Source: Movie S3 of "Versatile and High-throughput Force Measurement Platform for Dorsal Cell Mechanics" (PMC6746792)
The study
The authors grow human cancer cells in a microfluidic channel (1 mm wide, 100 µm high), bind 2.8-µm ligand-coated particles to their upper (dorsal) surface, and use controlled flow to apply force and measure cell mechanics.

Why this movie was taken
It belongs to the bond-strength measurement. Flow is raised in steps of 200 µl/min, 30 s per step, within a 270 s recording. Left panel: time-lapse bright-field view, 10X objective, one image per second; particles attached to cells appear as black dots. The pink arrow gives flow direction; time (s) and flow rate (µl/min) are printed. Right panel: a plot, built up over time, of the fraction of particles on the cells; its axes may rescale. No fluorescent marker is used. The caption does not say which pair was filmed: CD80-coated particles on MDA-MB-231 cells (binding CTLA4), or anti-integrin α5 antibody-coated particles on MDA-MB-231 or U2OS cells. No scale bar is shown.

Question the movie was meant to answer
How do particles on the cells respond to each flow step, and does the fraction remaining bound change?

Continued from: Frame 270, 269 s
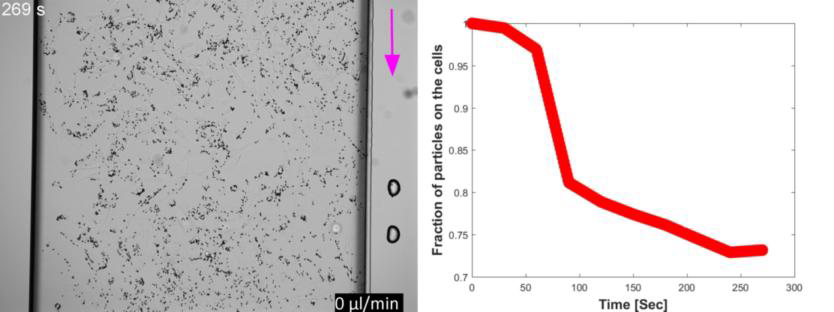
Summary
The cancer cells hold ligand-coated beads on their upper membranes through receptors, probably many bonds per bead, while flow pulls each bead downstream. A bead leaves when its bonds, the membrane anchorage beneath it, or its contact with another bead fails. The plotted attached fraction is 0.994 after 30 s without flow, 0.97 after 200 µl/min, and about 0.81 after 400 µl/min. In the frames, most of that large loss comes in two bursts, at 59-63 s and 66-70 s, each as all the beads lurch about 1 µm downstream. A further burst follows at 93-94 s. From 600 to 1400 µl/min, each step removes only about 1.5-3% of the beads present at its start, although nominal drag rises to roughly 700 pN per bead by my estimate. The survivors creep downstream by about 1.5 µm between 119 and 239 s, then recoil by about 1.4 µm after flow stops, while the fraction stays near 0.73. The cells thus appear to carry a weakly held minority and a strongly held majority on an elastic, slowly yielding surface.

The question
The movie answers partly. Beads on the cells shift downstream under load, some abruptly detach, and the rest recoil on release. The fraction bound falls at every flow step, but very unequally: about three-fifths of all plotted loss falls at 400 µl/min (60-90 s). About 73% remain bound at 269 s, with no net loss after flow stops, and the half-detachment force was not reached. The plot joins roughly one count per step, so its slopes hide the bursts. These do not follow the printed settings exactly, so the force at each moment is uncertain. The ligand and cell line are unstated, so no specific bond strength can be assigned.

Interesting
1. Loss peaks in brief bursts at 400 µl/min, then stays low under greater nominal drag. The cells may hold distinct weak and strong beads, or reinforce loaded bonds; or the flow surged early and rose less than printed later. Confidence is high for the bursts, low for their cause. Record pressure or flow in the channel, apply 1400 µl/min directly, and reload the survivors, with receptor-blocking and uncoated-bead controls; for α5 integrin, add talin depletion.

2. Surviving beads creep together under load and recoil after release, mostly within 10 s, while fixed marks outside the channel stay still. Their receptors are probably coupled to a viscoelastic cortex, rather than hanging on freely growing membrane tethers. Confidence is high for the recoil, moderate for the cortex. Track beads at high magnification with labelled membrane and actin, with and without latrunculin.

3. At 181-182 s, an arc of beads swings about 70-90 µm downstream and catches again; another clump is drawn out from 199 to 239 s and springs back, and a bright rounded body fades and later reappears. Whole cell edges or cells may bend and peel, and a passing object seems to brush a strip of beads at 215-217 s, mixing other events into the bond measurement. Confidence is moderate that these happen, low for their cause. Label cell membranes, image floor contacts, and count beads separately on cells that remain.

